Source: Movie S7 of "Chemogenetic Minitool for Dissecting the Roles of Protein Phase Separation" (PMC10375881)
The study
The authors build a drug-controlled tool, SPARK-ON, intended to control protein phase separation in living cells without mutating the protein or changing its level. It has two parts, CEL (from cereblon) and ZIF (a zinc finger of Ikaros), designed to bind each other when the drug lenalidomide is present.

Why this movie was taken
It is part of the basic characterisation of the tool. Living HEK293 cells express CEL-EGFP-HOTag3 and ZIF-EGFP-HOTag6; the HOTags are short coiled coils that assemble into hexamers and tetramers, so that the drug should link many copies together. Both parts carry EGFP, so green shows where the tool proteins are, either spread out or concentrated in droplets. The cells were kept in lenalidomide for 10 min beforehand, and imaging began after the drug was removed. Single green panel; printed clock in min:sec, 00:00 to 13:30, 28 frames (about 30 s apart if evenly spaced). No scale bar is visible in the frames seen.

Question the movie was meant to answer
After lenalidomide is removed, does the distribution of the green protein in the cells change, and if so how and when?

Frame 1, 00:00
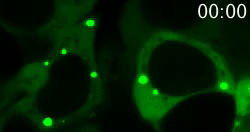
The tool proteins are already condensed at the start, as expected after 10 min in lenalidomide. The drug sits in the cereblon-derived pocket of CEL and completes a surface that grips ZIF, acting as a molecular glue. Because the HOTags hold CEL and ZIF in multi-copy assemblies, each drug-dependent contact can join one assembly to several others, and above a threshold concentration such a network separates from the cytosol.

Two HEK293 cells show this most clearly: one holds about five major EGFP-rich droplets and the other three, all in the cytoplasm and several lying against the nucleus. Their rounded outlines suggest liquid-like bodies shaped by surface tension, though shape alone does not prove fluidity. EGFP also fills the surrounding cytoplasm, so a dilute pool coexists with the droplets. The nuclei are nearly empty of EGFP, probably because the HOTag assemblies are too large to diffuse through nuclear pores, or because of an export signal not mentioned here.

Drug removal now tests whether the network needs continued lenalidomide. If the drug leaves the cells and CEL–ZIF contacts break, the droplets should shrink and return protein to the cytosol; if contacts are long-lived or the droplets have hardened, they should persist. One frame cannot yet distinguish these.

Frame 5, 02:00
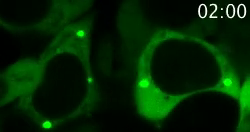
The droplets are dissolving within two minutes of drug removal, so the network appears to need continued lenalidomide. As the drug diffuses out of the cells, CEL–ZIF contacts probably break faster than they re-form, and HOTag assemblies leave the droplets for the cytosol.

The smallest bodies go first. In the cell with five droplets, the one beside the neighbouring cell is almost gone by 01:00, the next smallest is only a faint trace from 01:30, and a third, against the nucleus, has shrunk and dimmed by 02:00. The other cell's small perinuclear droplet is faint at 01:00, sharper at 01:30 and barely visible at 02:00, so it probably also moves through the focal plane as it fades. A faint body beside the very bright neighbour is lost by 01:30. The large droplets persist, slightly smaller. Small droplets hold less protein and have more surface for their volume. Ripening would also remove them, but should make the large ones grow.

Release into the cytosol cannot yet be seen. Cytoplasmic EGFP is nearly flat to 01:30 and jumps by about a fifth at 02:00, but the other cells in view, including ones with no clear droplets, brighten by the same fraction in that one frame, which points to focus or detection. The nuclei stay dark, as expected if the HOTag oligomers themselves remain intact.

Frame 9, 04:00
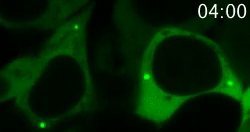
The large droplets are now dissolving too, in both cells, so the loss no longer affects mainly small bodies. As lenalidomide keeps leaving, fewer CEL–ZIF contacts probably hold at any moment, and the cytosolic concentration needed to sustain a droplet rises above what the cell contains.

In the cell that began with five droplets, the shrinking one against the nucleus collapses to a trace by 02:30. Its two large droplets shrink steadily, and the one farther from the nucleus is only a small dot by 04:00. Both droplets in the other cell shrink over the same period. With no droplet growing, ripening cannot be the main cause. The survivors stay compact and bright as they shrink, suggesting that assemblies leave from the surface, although display saturation could hide dilution inside. They do not visibly swell first, as strongly cross-linked polymer condensates can when weakened in vitro (PMC11733949).

The cytosol keeps no clear droplet-specific gain: all cells in view lose most of the sudden extra brightness of 02:00 by 03:30. At 04:00 the cytoplasm around both nuclei is about a tenth brighter than at the start, but so is the bright neighbour, so released protein cannot be told from a general change in signal. The faint trace left by the dimmer cell's next-smallest droplet sharpens to a speck at 03:00 and is gone by 03:30, probably that same remnant crossing the focal plane.

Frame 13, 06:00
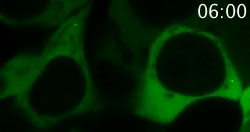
The condensed phase is nearly gone from both cells by six minutes, so drug removal has almost completely reversed the assembly. Too few CEL–ZIF contacts probably remain to hold a network together, although the proteins themselves are still present, as the EGFP-filled cytoplasm shows.

In the dimmer cell, the droplet at the nuclear edge becomes a faint smear at 04:30 and is not seen from 05:00, while the one far from the nucleus shrinks to a pinpoint. In the brighter cell, the larger droplet contracts steadily to a small bright dot at 05:30 and is not seen at 06:00; its partner survives as a speck. The gradual shrinkage supports loss from the surface. The two abrupt disappearances are probably partly droplets leaving the focal plane, because the plane through the cells is changing: the dark nucleus of a dim cell between the two begins to come into view. The brighter cell's nucleus is also rounder, with a profile about 17% larger than at the start, which could be a real shape change or a different slice through it.

Both cells clear on a similar schedule despite different cytosolic EGFP levels, so drug escape or contact breakage may set the pace. Nuclei remain dark, consistent with intact HOTag oligomers.

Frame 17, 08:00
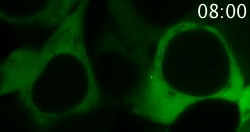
The tool proteins are reaching their dispersed state: only pinpoint remnants of the original droplets are left, and no large droplet re-forms. This is expected once too little lenalidomide remains to hold CEL to ZIF, leaving separate HOTag assemblies spread through the cytosol. The pinpoint far from the nucleus in the dimmer cell is almost lost at 06:30, and the brighter cell's surviving speck is no longer seen at that time.

The brighter cell's larger droplet, unseen at 06:00, was probably out of focus rather than finished. A pinpoint sits at the same place on the cell's edge at 06:30, is absent at 07:00, and returns at 07:30 and 08:00, weaker than before and dimming further. That fits the last remnant of the droplet moving in and out of the focal plane as it dissolves. Two other pinpoints appear: one below the dimmer cell's nucleus at 07:00 and 07:30, and one at 07:30 in the corner of the brighter cell where its second droplet had been, only faint at 08:00. They may also be remnants, or small vesicles carrying EGFP. None grows, so they do not suggest renewed condensation.

The cytoplasm stays EGFP-filled, and the nuclei remain dark, so dissolving the droplets has not visibly let the tool proteins enter them.

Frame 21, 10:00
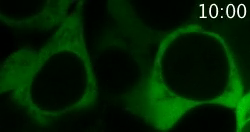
The tool proteins stay dispersed through this interval, with no droplet re-forming in either cell. The dissolved state therefore looks stable rather than a pause, as expected if too little lenalidomide remains for CEL and ZIF to rebuild a network. The dimming remnant at the brighter cell's edge, still present at 08:00, is not seen from 08:30 on, and only a very faint speck below the dim cell between the two shows briefly around 09:00, so the leftover particles are not seeding new condensates.

EGFP fills the cytoplasm with no lasting fall, which argues against substantial loss of the tool proteins over these two minutes. All cells brighten by about a tenth at 08:30 and then ease back, a shared step that reports focus or detection rather than new protein. Small darker patches beside the brighter cell's nucleus are probably organelles that exclude the proteins. That cell also shifts slightly and shows a small cytoplasmic bump over its nucleus from about 09:00, probably ordinary shape change seen through a slightly different plane. The nuclei remain dark, so the dispersed proteins still appear to be kept out.

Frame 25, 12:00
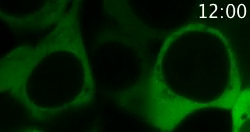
The tool proteins remain dispersed, with no droplet re-forming by 12:00, about six minutes after the large droplets had nearly gone. Even the visible part of the brightest neighbour, beside the brighter cell, has smooth EGFP apart from a dark pocket, probably a vacuole or other organelle that excludes the proteins. High tool levels therefore do not appear sufficient for visible condensation without the drug, although most of that cell is out of view. A faint pinpoint at the brighter cell's edge at 11:30 and 12:00 lies close to where the last droplet remnant sat at 08:00. It may be that remnant back in focus or a small vesicle, and it does not grow.

The cells are still changing shape: the bump over the brighter cell's nucleus flattens into a smoother rim by 12:00, and the dimmer cell's nucleus shifts gradually. The brighter cell's nuclear profile has kept widening slowly, while the dimmer cell's has not, so this is not a uniform change across the field. These movements do not accompany any re-condensation. Cytoplasmic EGFP shows no clear trend and the nuclei stay dark, so the dispersed proteins remain largely cytoplasmic.

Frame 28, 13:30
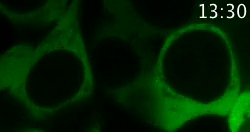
The tool proteins end the movie dispersed: no droplet has re-formed by 13:30, more than seven minutes after the large ones had nearly gone. Cytoplasmic EGFP persists without a clear trend, so the dispersed pool is not being destroyed on this timescale. Protein released from the droplets presumably joined it, but the gain is too small to separate from brightness changes shared by all cells. Faint pinpoints remain at the brighter cell's edge beside its nucleus, but they do not grow.

The visible change is in cell shape. The cytoplasm beneath the brighter cell's nucleus thickens steadily as its lower border spreads into the unlabelled space, while the very bright neighbour shifts against it and its dark pocket moves almost out of view. The brighter cell's nuclear profile is now about 30% larger than at 00:00 and nearly round, whereas the dimmer cell's has changed little in area. This is probably ordinary cell movement and spreading, with some focus drift.

Condensation is therefore reversible within minutes of drug removal, with small droplets lost first and the large ones shrinking over about six minutes. The pace probably combines drug escape with CEL–ZIF dissociation, which this movie cannot separate. Nor does it test whether lenalidomide could condense the proteins again.

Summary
SPARK-ON uses lenalidomide to join CEL to ZIF. Because HOTag3 and HOTag6 hold these parts in hexamers and tetramers, many drug-dependent contacts can build a network that separates from the cytosol. At 00:00 the two main HEK293 cells hold about five and three major EGFP-rich droplets, alongside a dilute cytoplasmic pool. After drug removal the droplets dissolve, probably because lenalidomide leaves the cells and CEL–ZIF contacts break faster than they re-form. The smallest are lost or faint by about 02:00. By 04:00 two shrunken droplets remain in each cell, and by 06:00 only specks are in view. None grows, so transfer of protein from small to large droplets cannot be the main cause. A dimming pinpoint at the site of the brighter cell's larger droplet is seen on and off until 08:00, probably its last remnant. Cytoplasmic EGFP persists, but its jumps at 02:00 and 08:30 are shared by all cells and do not report release. From then to 13:30 the proteins stay dispersed, with only occasional pinpoints, while the cells gradually change shape. The nuclei stay nearly empty of EGFP throughout.

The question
Yes: the tool proteins go from droplets plus a dilute pool to an almost entirely dispersed cytoplasmic state. Loss is under way within two minutes, as small droplets fade and large ones shrink, and is nearly complete by about 06:00 to 06:30, with a last trace to 08:00. Comparing 00:00, 04:00 and 08:00 shows the change; 10:00 and 13:30 show that it lasts.

The movie answers the descriptive question clearly for these two cells. It answers the cause only partly: no cells kept in lenalidomide are shown, focus shifts affect exact disappearance times, and drug escape cannot be separated from contact breakage. The return of droplet protein to the cytosol is inferred rather than measured. Re-condensation on adding drug again is not tested.

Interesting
1. The dispersed proteins stay out of the nucleus to 13:30. HOTag oligomers probably survive drug loss. Passive passage through nuclear pores has no sharp cutoff but becomes slow above about 40–60 kDa (PMC9437005), and six EGFPs alone exceed 160 kDa. In a companion movie of droplet formation, a region that is probably the nucleus is already dark before the drug is added, so the exclusion does not seem to depend on droplets. I am confident of the exclusion, less so of the cause. Versions without HOTags, an export inhibitor and size measurements by fluorescence correlation spectroscopy would test it.

2. Small droplets vanish first, and both cells clear on a similar schedule despite different cytosolic EGFP. Surface-limited loss could explain the first, and shared drug escape the second. Another companion movie shows two droplets fusing and rounding up, which supports liquid droplets whose assemblies can leave freely. Confidence is moderate for the order and low for the mechanism. Fast three-dimensional imaging of many cells, with unsaturated intensities and varied washout rates, would help.

3. The brighter cell's nucleus becomes rounder and its profile grows by about 30% between about 02:00 and 13:30, while the dimmer cell's keeps nearly the same area but loses its uneven outline. Recovery from the medium change, relief from nearby droplets or cell spreading could do this, but so could a changing focal plane, and a dim cell's nucleus coming into view between them shows that the plane through the cells did change. Confidence in the cause is low. Volume imaging with a nuclear-envelope marker and a mock wash of droplet-free cells would distinguish them.

